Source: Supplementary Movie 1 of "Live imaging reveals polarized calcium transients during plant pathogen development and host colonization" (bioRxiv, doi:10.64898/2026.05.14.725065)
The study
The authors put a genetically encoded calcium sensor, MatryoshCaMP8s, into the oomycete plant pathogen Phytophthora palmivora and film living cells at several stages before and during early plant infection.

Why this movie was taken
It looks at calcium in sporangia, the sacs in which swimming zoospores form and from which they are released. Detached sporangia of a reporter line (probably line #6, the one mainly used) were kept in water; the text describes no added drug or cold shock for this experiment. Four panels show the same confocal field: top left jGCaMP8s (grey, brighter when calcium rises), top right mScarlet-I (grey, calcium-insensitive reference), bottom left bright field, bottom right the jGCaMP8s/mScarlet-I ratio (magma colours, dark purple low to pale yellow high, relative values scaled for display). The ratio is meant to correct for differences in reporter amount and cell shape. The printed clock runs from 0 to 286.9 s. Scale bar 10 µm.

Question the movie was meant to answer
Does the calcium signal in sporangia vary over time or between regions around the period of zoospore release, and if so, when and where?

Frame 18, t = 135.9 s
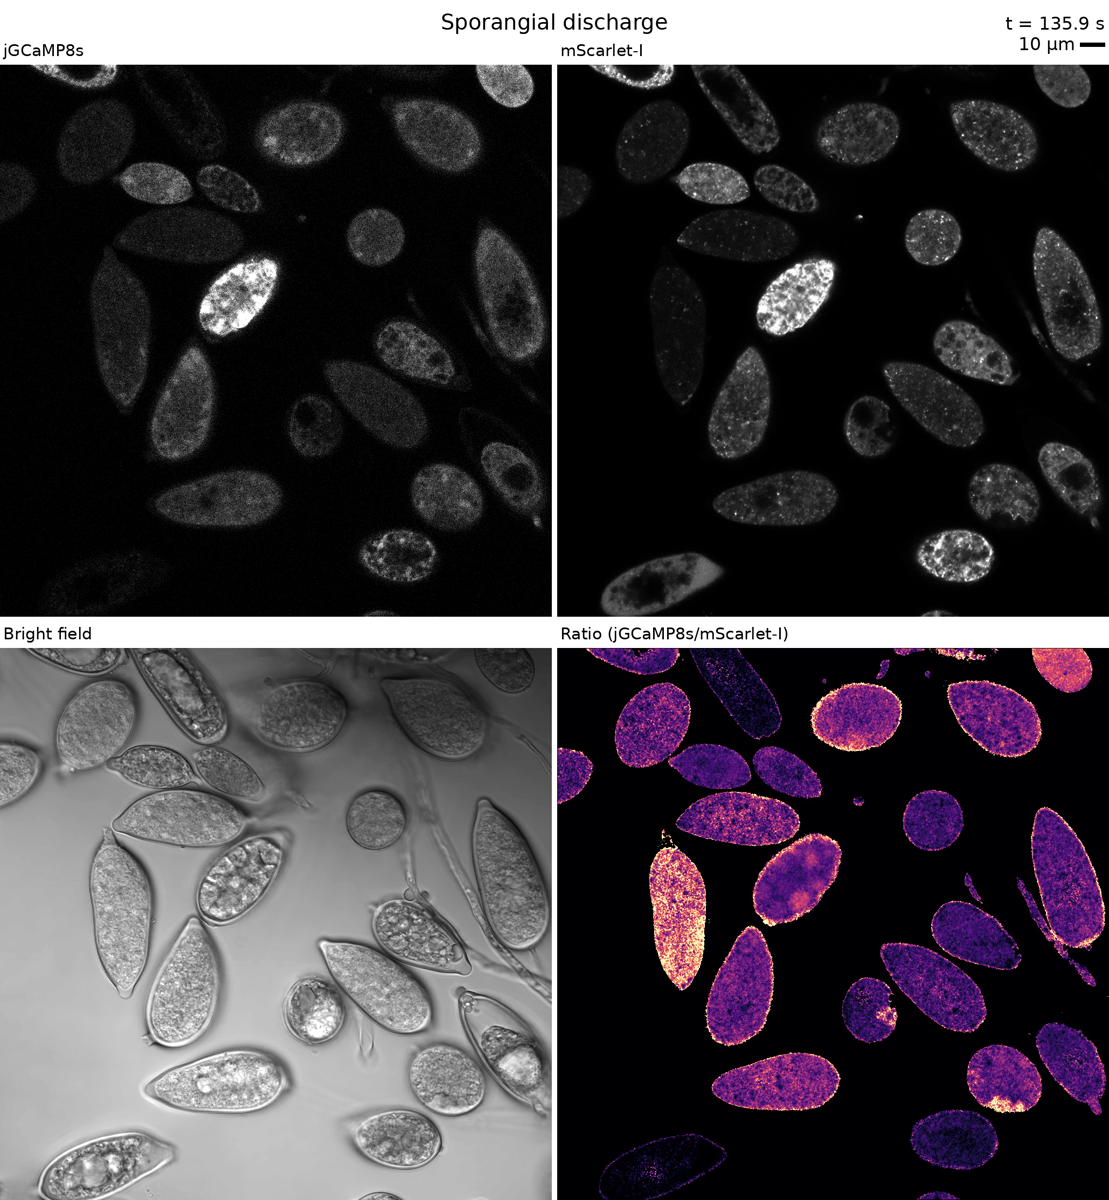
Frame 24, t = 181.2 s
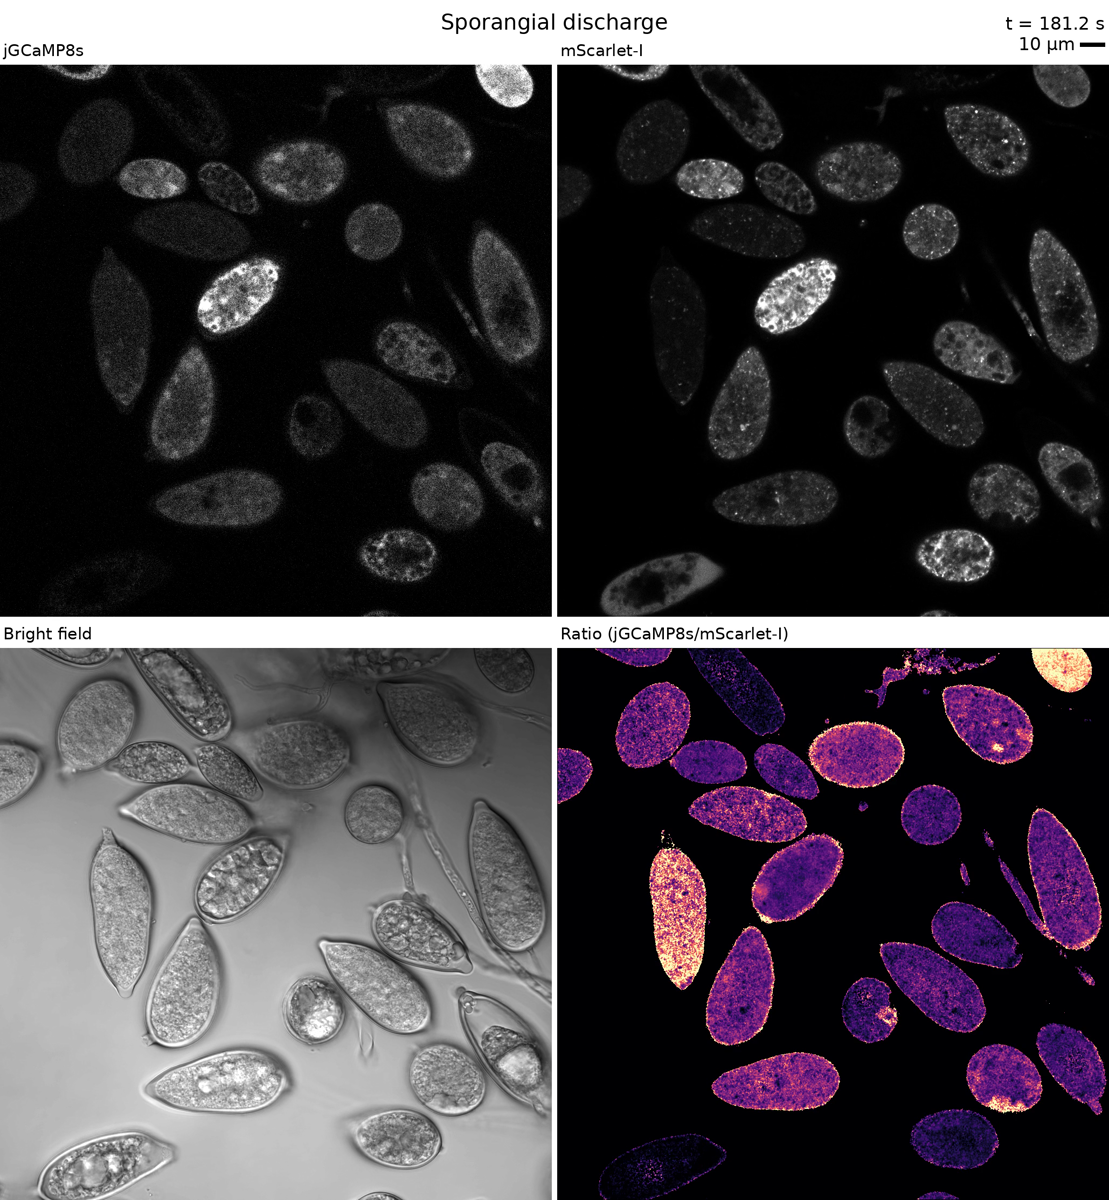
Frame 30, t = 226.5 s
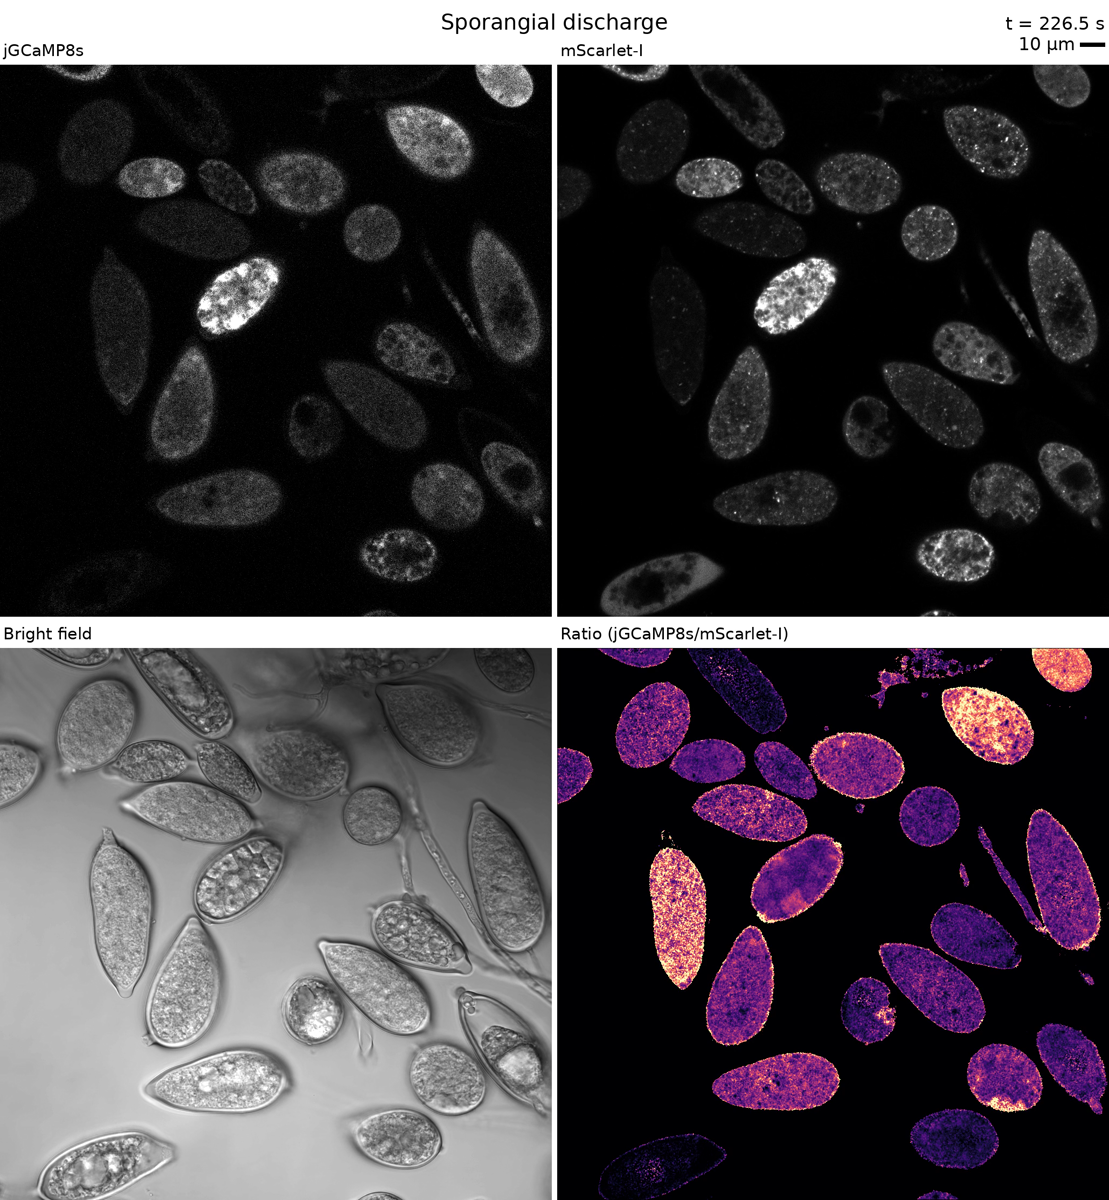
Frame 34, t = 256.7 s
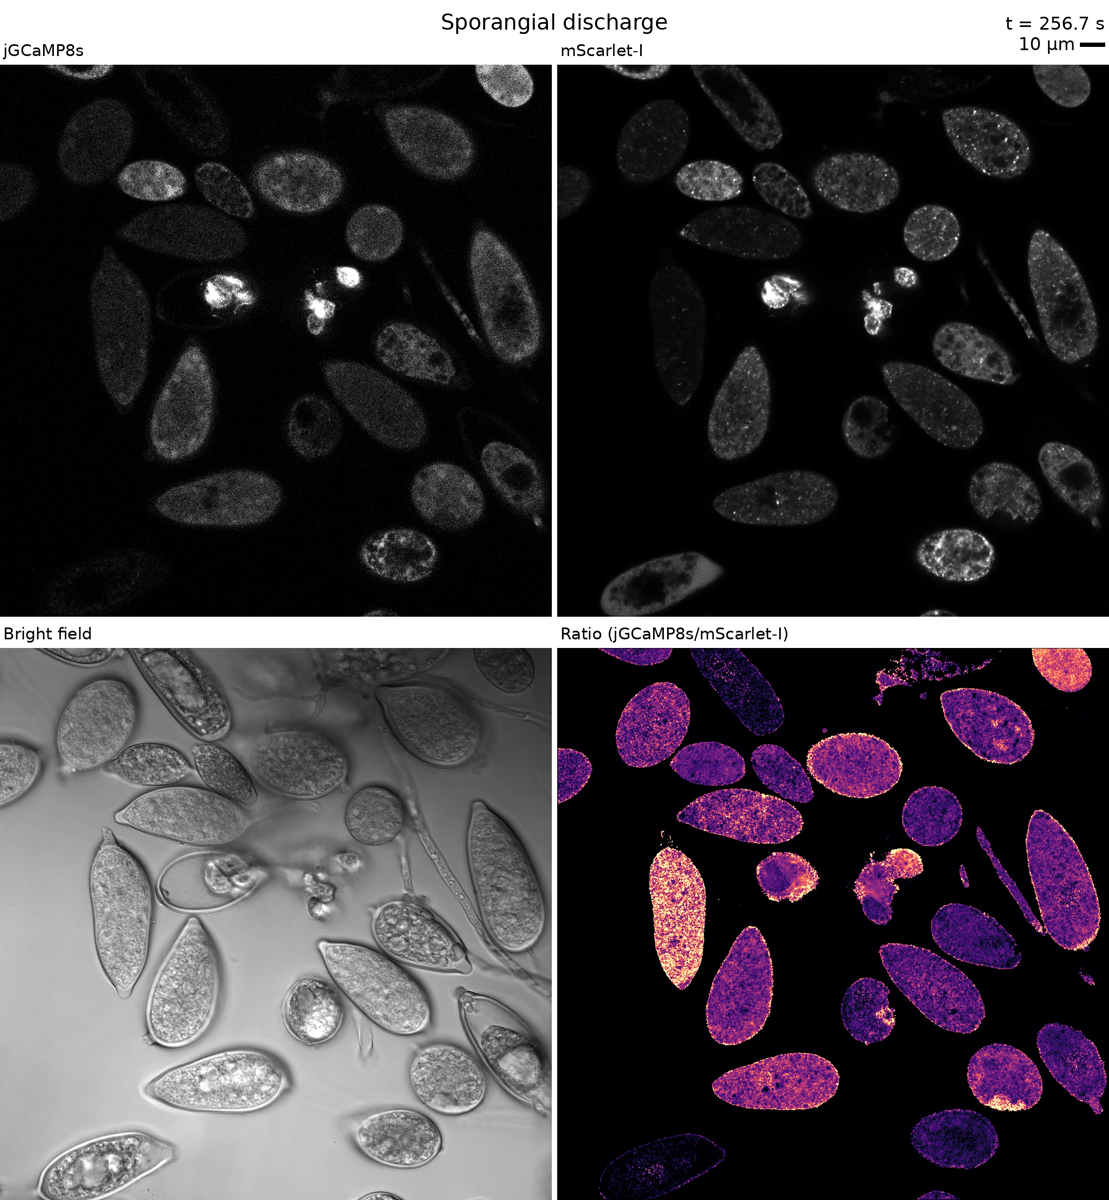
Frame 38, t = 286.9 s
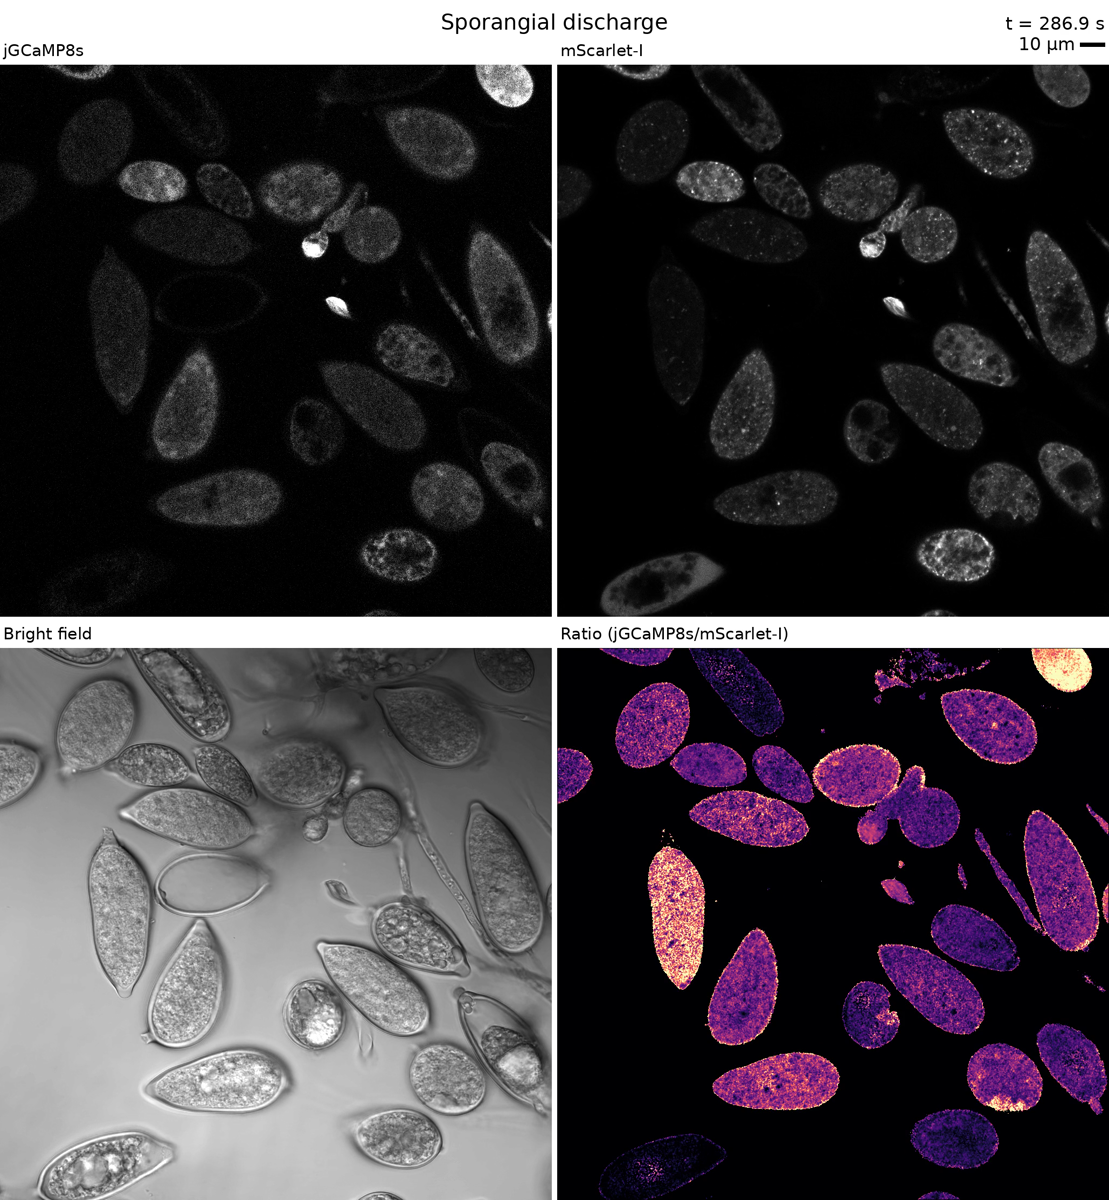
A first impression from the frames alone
Calcium is highest at the exit and in the last bodies to leave, then appears lower in bodies farther out. Frames: at 242 s the neck and emerging lobe have a raised ratio while much of the content inside is low. At 257 s the residual cluster is highest on its exit-facing side and one outside body is high. At 272 s the last body inside is very high. At 287 s most visible bodies are moderate or low. Inference: squeezing through the neck, the loss of confinement, or the change from sporangial fluid to water may open calcium channels briefly in each zoospore. Individuals cannot be tracked, and fast motion between channels can create ratio edges.

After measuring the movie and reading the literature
Calcium-sensor signal is raised in some exiting zoospores
As one spore sac of a plant pathogen emptied, 5 of 8 sightings of material outside it, and the last cell inside, gave a raised calcium-sensor signal, but whether leaving through the exit causes this was not tested and part of the bright neck may be glow from the sac's wall.

The tests that would decide the cause could not be run: zoospores cannot be followed at 15 s spacing, no second discharge exists in the movies opened, and there is no untransformed, calcium-insensitive or channel-blocked control. What follows concerns one sporangium in four independent images.

Phytophthora sporangia release zoospores through an apical pore. The first reader saw the calcium ratio highest at the exit and in the last zoospores, lower farther out, and suggested that squeezing or water contact opens channels.

Part of this is there. Using only bright cores, 5 of 8 outside body-sightings have a median index above 100, against 68-69 for the packed content at 242 s. The last body inside reads 156-163 at 272 s, and the exit-facing side of the residual cluster about 125 against 67-70 deeper. That difference survives matching for reference brightness, and green and red align within half a pixel. Raw saturation could not be checked.

The outward decline is inconsistent. The farthest body is lower in 2 of 3 images with several outside bodies, but the highest of all at 257 s. At 272 s, two bodies at similar distance read 127 and 71-75, so distance cannot be the whole explanation. The neck is unsafe: the emptied wall glows in green and hardly in red, including at the pore, probably autofluorescence, which raises the ratio where reporter is dim.

The trigger is untested, and timing gives mixed evidence. Against pore passage, the last body and exit-facing side are high before leaving; body-sized patches reach 119-144 in 5 of 16 pre-release images; one intact neighbour flares from 88 to 169 and back. In favour of some release effect, small-disc maxima (156, 169, 175) and pooled ratio (94, 124, 86) exceed every pre-release image in 3 of 4 release images each. Larger discs barely separate them (at most 131 before, 136 during), and the pool is biased by departing bodies.

I favour continuation of the asynchronous pre-release transients (about 50%), with a general discharge effect or a passage effect about 20% each and artefact in the cores about 10%.

The authors' Fig. 4a prints two of the four images, showing the bright lobe and neck, but text and plots treat only the interior before emptying. Their Discussion already proposes mechanical constraint and Piezo-like channels; review PMC4820453 links mechanical stimuli to release. Left as new are the measurements during exit and the green-only wall. The other two movies contain no discharge.

Verdict: raised sensor ratio in some exiting bodies of one sporangium is seen; a pulse triggered at the neck, with recovery outside, is not established.

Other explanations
1. Pore passage, loss of confinement or water contact opens channels in each zoospore (about 20%). For: lobe, exit-facing side and last body are raised; farthest bodies lower in 2 of 3 multi-body images. Against: last body and exit-facing side are high before leaving; 257 s is reversed; bursts occur without passage. Time-locking to passage untested.
2. Discharge as a whole (pressure, motility onset) raises calcium in many zoospores (about 20%). For: pooled ratio and disc maxima above baseline in 3 of 4 release images. Against: 3 of 8 outside sightings low; pooled ratio not raised at 242 s (79).
3. Optical artefact explains the body cores (about 10%). Against: survives erosion, brightness matching and alignment. Not excluded: raw detector saturation (display greys saturate in cores; raw data unavailable), fast shape change between channels. For the neck/rim alone a substantial artefact is about 60% likely: the wall is green-only.
4. Bleaching or scaling: slow drift only; cannot make within-image differences.

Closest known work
Nearest: source preprint 10.64898/2026.05.14.725065 (opened): same sporangium, pre-release transients, and two release images printed. Left as new: counts and ratios of bodies during exit, and the green-only wall.
PMC4820453 (opened, passages): review saying mechanical stimuli matter in zoospore release, listing Piezo homologues, citing Jackson & Hardham 1996 for cold-shock calcium rises in P. cinnamomi sporangia; no imaging of exit.
PMC5395580 (opened, passages): PpMID1 silencing blocks cleavage; cites the same work for a calcium rise during cleavage; nothing on exit.
PMC5322657 (opened, passages): calcium-dependent transcription in zoosporogenesis; no imaging.
PMC9500583 (opened, passages): review; nothing on discharge calcium returned.
Jackson & Hardham 1996 was not opened. Title/abstract searches returned no paper on calcium during pore passage; this does not prove absence.

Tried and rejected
Duplicate frames: halve the evidence. Rim-only explanation for bodies: rejected. Body-scale channel misregistration: not seen, though greys were clipped at 200 for that test. Per-frame rescaling: not seen. Consistent exit-pole preference before release: not found; slightly exit-high at 136 and 196 s (79, 79 v base 68, 70), base-high at 211 s (67 v 101) and 226 s (64 v 73). Uniform outward decline: fails at 257 s. Control windows falling on background or moving neighbours (zeros), and call-30 'lobe' and 'outermost' brightness strata that overlap neighbours, were not used. One nearby intact sporangium flared at 272 s (88 to 169 to 92). Correction to my first version: I had said pre-release values were comparable without giving the higher release values, omitted the 226 s patch, and understated that the farthest body is lower in 2 of 3 multi-body images.

